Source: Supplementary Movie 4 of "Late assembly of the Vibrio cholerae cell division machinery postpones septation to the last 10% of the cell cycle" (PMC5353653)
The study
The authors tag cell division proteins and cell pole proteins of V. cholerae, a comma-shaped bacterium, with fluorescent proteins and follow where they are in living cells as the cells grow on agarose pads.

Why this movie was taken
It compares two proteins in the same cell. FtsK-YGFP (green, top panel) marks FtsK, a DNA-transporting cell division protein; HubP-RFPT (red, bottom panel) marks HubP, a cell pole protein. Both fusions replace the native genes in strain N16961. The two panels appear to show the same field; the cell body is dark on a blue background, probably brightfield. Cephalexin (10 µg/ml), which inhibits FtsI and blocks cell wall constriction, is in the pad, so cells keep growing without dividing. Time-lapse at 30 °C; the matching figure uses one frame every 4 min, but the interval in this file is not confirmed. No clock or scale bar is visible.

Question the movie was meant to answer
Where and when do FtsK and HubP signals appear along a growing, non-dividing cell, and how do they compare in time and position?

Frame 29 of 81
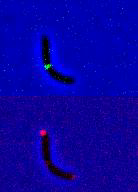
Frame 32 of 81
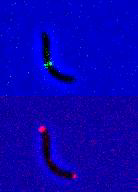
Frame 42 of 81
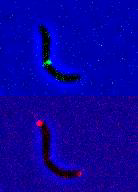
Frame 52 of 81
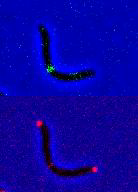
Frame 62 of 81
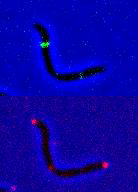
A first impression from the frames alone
FtsK nearly disperses from midcell, scatters toward the future sites, then returns: an apparent aborted switch. Seen: the midcell band dips in 33-34 and 40-41, then nearly vanishes in 43-44. In 44 FtsK specks are concentrated partway along the old-pole arm, near where a band forms about ten frames later, and also along the new-pole arm. A compact midcell band is back by 45-46, while the cell outline and HubP poles stay sharp. Inference: the stalled machinery is metastable, and FtsK tests the quarter positions before it commits to them.

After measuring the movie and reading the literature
Division protein briefly leaves midcell, then returns
In one of three cholera bacteria filmed while blocked from dividing, the protein FtsK scattered from its midcell band along the cell and re-formed the band within minutes, about half an hour before it left for good, and whether the scatter was aimed at the future division sites is not settled.

One thing first: the cause is untested. FtsZ was not imaged in this cell, there is no membrane marker or z-stack, and the event is in 1 of 3 filmed cells.

A bacterium blocked by cephalexin cannot constrict, yet keeps building division machinery, first at midcell, then at the quarter positions. Does FtsK, once settled at midcell, ever let go and come back? In this cell it does.

Seen. From frame 6 to 32 about three quarters of visible FtsK sits at midcell. The share falls to 0.35 at 40-41, recovers to 0.53 at 42, falls to 0.20 and 0.17 at 43-44, and is 0.51 and 0.62 at 45-46: flicker rather than one excursion. The missing signal is in the arms, where signal per pixel doubles and then halves; total drops only 6-10%. Over frames 36-52 total varies by 5%, band by 31%. HubP, brightfield sharpness and background hold steady. Fluorescence was on a spinning disk, where defocus should lose light rather than move it along the cell. The legend gives 3 min per frame. The measure also finds the true switch at 54. Less secure is the early dip at 33-35: total fell there and jumped at 36, so focus or gain may have varied.

Targeting of the quarter sites is not established. Frame 43 peaks at a later site, and frames 43-44 together give p = 0.039. But frame 44, the one named by the first reader, peaks elsewhere, the four dispersed frames give p = 0.28, and compact frames 36-39 and 46-51 score similarly in single arms. Just before the real switch the same test gives p = 0.006, so it can see targeting.

Best reading, as inference: the stalled midcell machine of this cell becomes unstable before it is abandoned, and FtsK is recaptured there. Against it, Movie 3 shows gradual loss with no return, and in Movie 2 midcell FtsK stays compact while quarter bands appear.

The paper plots this cell in Fig. 5d but at times that skip the event. Its supplementary figures show FtsK scattered before midcell assembly in untreated cells and compact bands in a filament. The nearest papers opened describe unstable or relocating FtsZ rings in B. subtilis. What remains new is FtsK leaving and regaining an established band within minutes, once. Decisive next step: FtsZ and FtsK with a membrane marker, z-stacks and faster frames, in many filaments.

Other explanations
1) Sampling of the quarter sites (reader's inference): about 0.20, neither shown nor excluded. For: frame 43 peaks at 0.78, near the later new-arm site 0.775; a rotation test on frames 43-44 gives 1.40x at the two sites, p = 0.039 uncorrected. The same test is positive just before the real switch (52-53: 1.74x, p = 0.006), so it can detect targeting. Against: frame 44 peaks at 0.27 and 0.66, frame 40 at 0.37, later old-arm site near 0.21; over 40, 41, 43, 44 it is 1.08x, p = 0.28; the old arm alone in 43-44 is p = 0.27 and the new arm p = 0.057; compact frames 36-39 (new arm 1.32x, p = 0.03) and 46-51 (old arm 1.24x, p = 0.02) score as well without dispersal. Six frame groups were tried, each by arm, so p = 0.04 is not persuasive. 2) YFP-only focus or exposure change: about 0.10. Fluorescence was on a spinning disk, where defocus should lose light; arm signal instead doubles, and HubP and brightfield hold. But the total step at frame 36 shows that focus or gain may vary. 3) Display scaling, compression or splicing: about 0.03; steady background, continuous growth, no duplicates. 4) Recruitment noise without divisome instability, or bleaching: about 0.07; bleaching does not explain recovery.

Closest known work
Nearest opened: PMC5353653 (source): same species, fusion and drug; scattered FtsK before settling, but not loss and return of a formed band. PMC5108771 (opened at passages): B. subtilis Z-rings disassemble after prolonged loss of late division proteins and re-form when FtsW is re-induced; same idea of an unstable stalled ring, but over hours, FtsZ, and experimentally reversed. PMC8079713 (opened at passages): B. subtilis nascent FtsZ filaments assemble transiently over a wide midcell zone before condensing; early stage, not an established band. PMC7858058 (opened at passages): in B. subtilis noc mutants decondensed FtsZ splits from the old ring and migrates to the next site; no return described in those passages. PMC4125044 (opened at passages): E. coli in cephalexin have Z-rings essentially only at midcell; contrast. PMC3870252, PMC9426451 (abstracts only, not opened): FtsK hexamers at midcell; FtsN arrival. Left as new: spontaneous loss and return of FtsK from an established, stalled midcell band within minutes, in one cell.

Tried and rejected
Enrichment at later band sites: not consistent, including p = 0.039 for frames 43-44 alone and similar scores in compact frames. General focus loss, rescaling, duplicates: not supported. A check failed on a print error. Axis tracing fails around frames 69-74 of the main movie and from about 25 in Movie 2; the Movie 2 value of 0.06 at frame 32 is such an error, since the band is visible there. An axis-free measure replaced it. I dropped my earlier wording of 'deepening bouts': the first dip is not secure enough.

